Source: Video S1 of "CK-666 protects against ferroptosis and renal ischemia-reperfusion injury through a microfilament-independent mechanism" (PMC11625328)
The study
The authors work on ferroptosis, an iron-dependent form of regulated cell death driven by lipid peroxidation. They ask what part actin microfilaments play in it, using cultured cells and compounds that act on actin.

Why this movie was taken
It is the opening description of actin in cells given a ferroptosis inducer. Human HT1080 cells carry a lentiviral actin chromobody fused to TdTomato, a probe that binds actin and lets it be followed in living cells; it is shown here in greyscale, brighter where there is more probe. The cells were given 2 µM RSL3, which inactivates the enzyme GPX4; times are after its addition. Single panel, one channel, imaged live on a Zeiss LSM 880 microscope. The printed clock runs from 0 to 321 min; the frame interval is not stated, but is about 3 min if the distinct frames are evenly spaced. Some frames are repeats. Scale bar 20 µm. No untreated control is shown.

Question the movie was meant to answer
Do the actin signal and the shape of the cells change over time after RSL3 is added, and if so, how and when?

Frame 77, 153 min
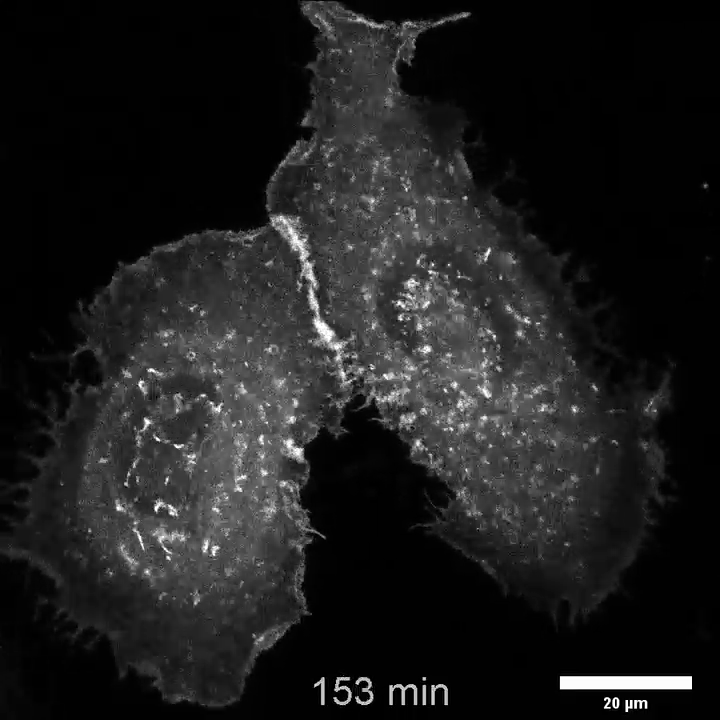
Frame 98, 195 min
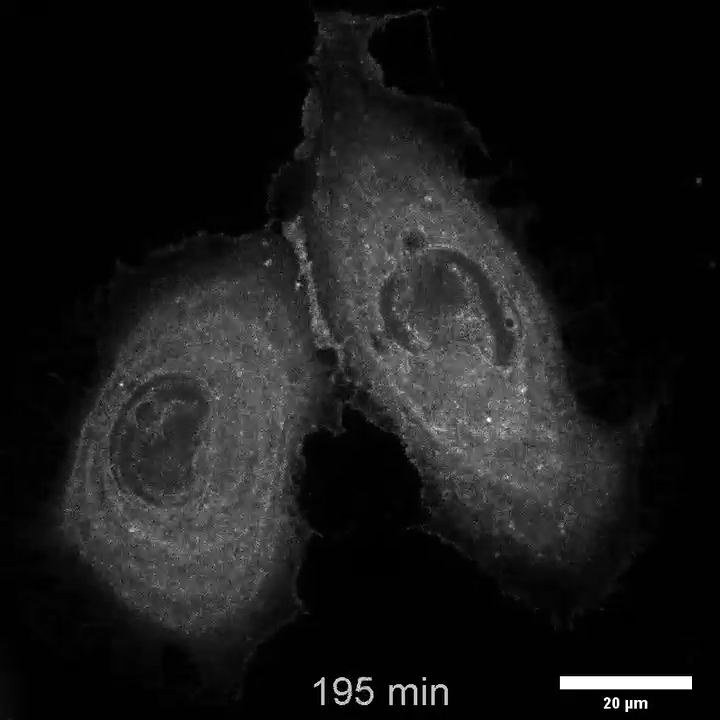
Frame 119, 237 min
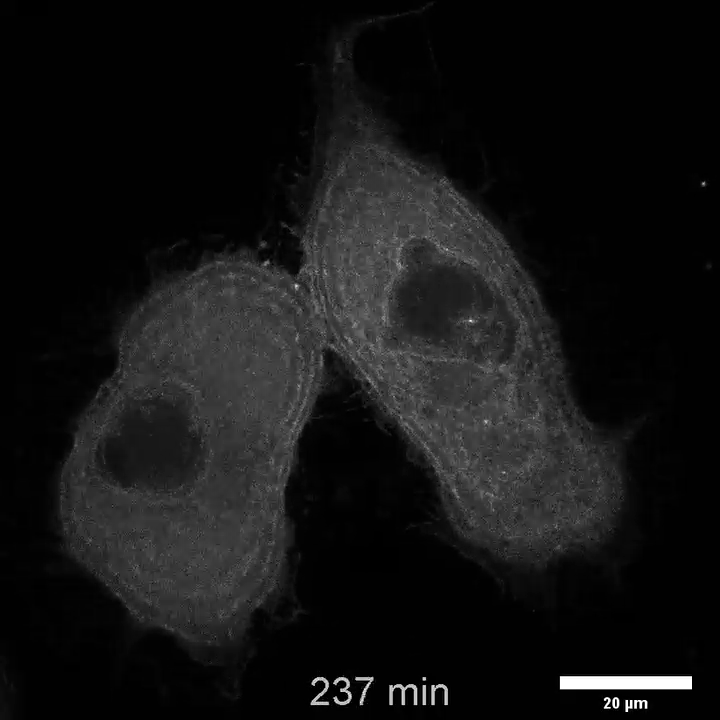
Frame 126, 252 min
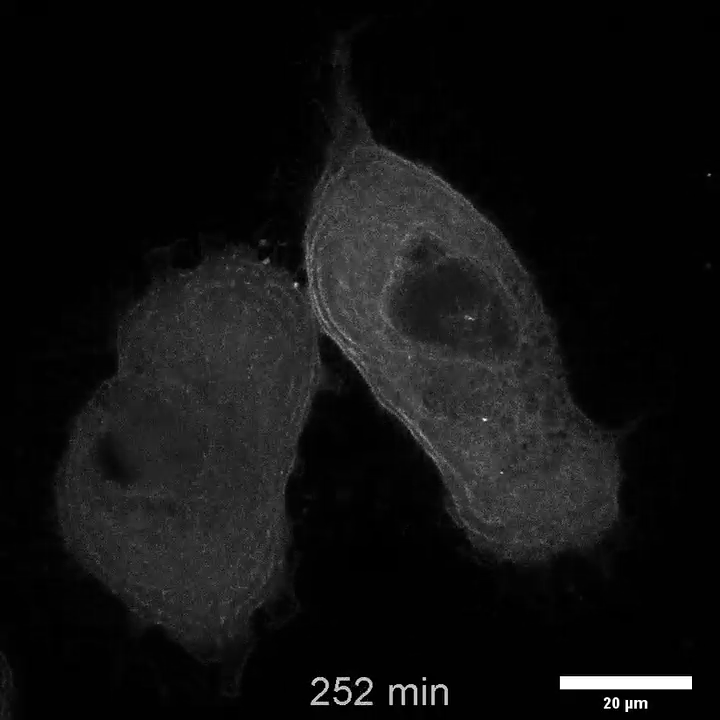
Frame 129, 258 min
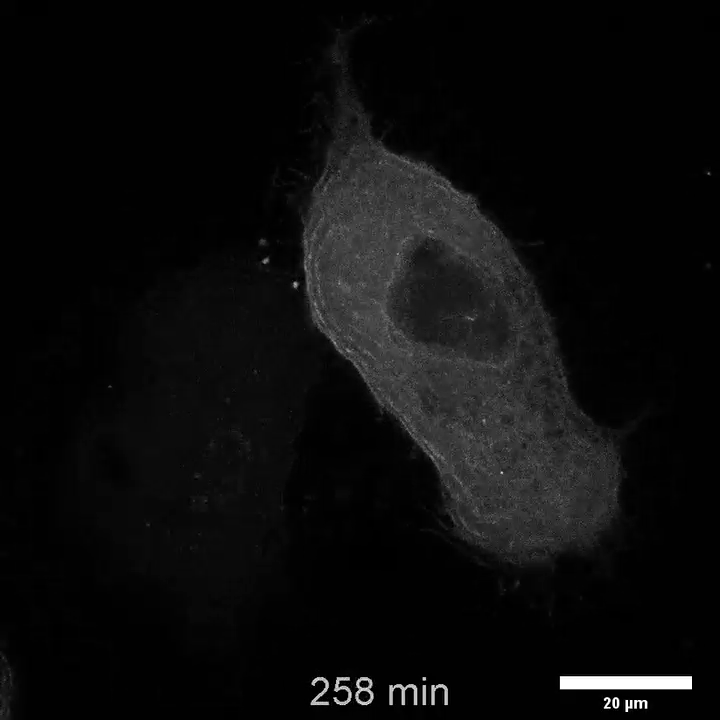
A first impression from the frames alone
Nested, roughly parallel actin lines that follow the cell outline like contour lines while the cells compact. Seen: faint arcs appear around the left-hand nucleus by about 183-195 min. They sharpen into several nested lines parallel to the outline by 219-237 min, including a closed curve in the right-hand cell's lower lobe at about 246 min. Known: stress fibres usually link adhesions and rarely form many nested closed curves; contracting or rounding cells can form circumferential bundles or pleats. Inference: as each cell loses its flat margin, excess cortex may buckle into regular terraces, or each line may be left where the edge paused during retraction. Contraction and swelling predict opposite volume changes. The notes describe the lines but leave their nesting and spacing unexplained.

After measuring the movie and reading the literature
Nested lines are probably outlines of stacked slices
The nested lines that appear as two dying cells round up are probably not actin cables or folds: the movie flattens a stack of separate optical slices into one picture, and each slice can leave one outline of a domed cell, like height contours on a map; the movement of the lines supports this clearly in one of the two cells.

As two HT1080 cells die after RSL3, they lose their flat margins and become compact. Nested lines then appear, following each outline. The first reader suggested buckled cortex, or marks left by a pausing edge.

The lines are real features of the picture in 2 of 2 cells. They are faint, start around the left nucleus by about 159-174 min and form nested outlines by 195-237 min. The outermost gaps are about 2 µm.

Three things could not be done. There is no raw stack to inspect plane by plane, the z step is not given, and cell height cannot be measured. The right cell's motion also fails to support my reading.

The strongest evidence is the supplementary legend: the video is a maximum-intensity projection. Each frame overlays several focal planes. Where a bright domed surface crosses a plane it can leave an outline; as the dome rises, outlines should move outward and crowd at the steepening edge. A simulated dome did this at 1.5 and 2.5 µm steps and almost not at all at 0.3 µm.

The left cell behaves this way. At 189-216 min, 37 of 38 significant spokes out of 48 moved outward, against 7 of 16 at 60-87 min and 14 of 20 at 99-126 min; the outermost gap was the smaller in 26 of 32 spokes. Marks left by a pausing edge should not move, and folds should be carried inward.

The right cell is ambiguous. Outward motion was 13 of 19, no higher than before the lines (13 of 17 and 9 of 13); spacing showed no gradient, 19 of 36; an earlier analysis was mixed. Its left flank does show outward, converging tracks. The test recovered moving synthetic lines in 20 of 20 trials but stationary ones in only 2 of 20, so stationary lines in the right cell would be missed.

A later paper sharing an institute and department used the same cell line, inducer and microscope model with 0.5-2 µm steps and maximum projection. That is circumstantial support for coarse steps here.

The likely biology is ordinary: the cells round up. The paper reports shrinkage and loss of adherence and prints the lines in Figure 1A without comment. That maximum projection can mislead is already published (PMC5499208). I judge this a display artefact, about 90% likely overall, firmer for the left cell. True folds or actin bundles in the right cell are not excluded; its single z-planes would decide.

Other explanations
1. Lines left where the edge paused (about 1% left, 4% right). Predicts stationary lines outside the retreating body. In the left cell, lines start inside and move outward (37 of 38). In the right cell it is weakly tested, because the test misses stationary lines (2 of 20 found), though flank kymographs show moving tracks.
2. Buckled or pleated cortex (about 4%). Simplest expectation is inward carriage with the surface; against it in the left cell (1 or fewer inward spokes at 189-216 min). Not excluded in the right cell. No membrane marker or height data.
3. Circumferential actin bundles (about 3%). Could move in either direction, so motion alone does not exclude them; no independent evidence for several closed bundles.
4. Interference fringes, compression or repeated frames (about 2%). Repeats removed; compression blocks are square, while lines move coherently across frames. Wavelength dependence was not tested and cannot be, with one channel.

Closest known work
Nearest opened: PMC5499208 (passages). Same: maximum projection joins far-apart slices, makes images matching no real structure and can mislead. Differs: no contour rings in a rounding cell in the passages read. PMC12727941 (opened, passages): same cell line, inducer, microscope model and projection, z steps 0.5-2 µm; studies nuclear actin filaments, and nested lines were not found in the passages read. PMC12848307 (not opened; abstract opening): real circumferential actomyosin bundles, in endothelial cells. Searches found no report of nested actin lines in ferroptosis. What is left as new: only an example of a known display problem.

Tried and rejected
Fixed-centre spokes: clear for the left cell (27 of 28 and 19 of 24 outward), mixed for the right (8 of 17 and 2 of 11 outward); replaced with perpendicular spokes, which reduced but did not remove the right-cell ambiguity. Automatic peak lists were too noisy to follow or count single lines. The shuffled-null motion test is blind to stationary lines, so its near-zero counts are not used. Peak spacing depends on smoothing and the outermost peak may be the edge itself. The simulation shows the mechanism can work; it is not a fit, and no z step or height was estimated.

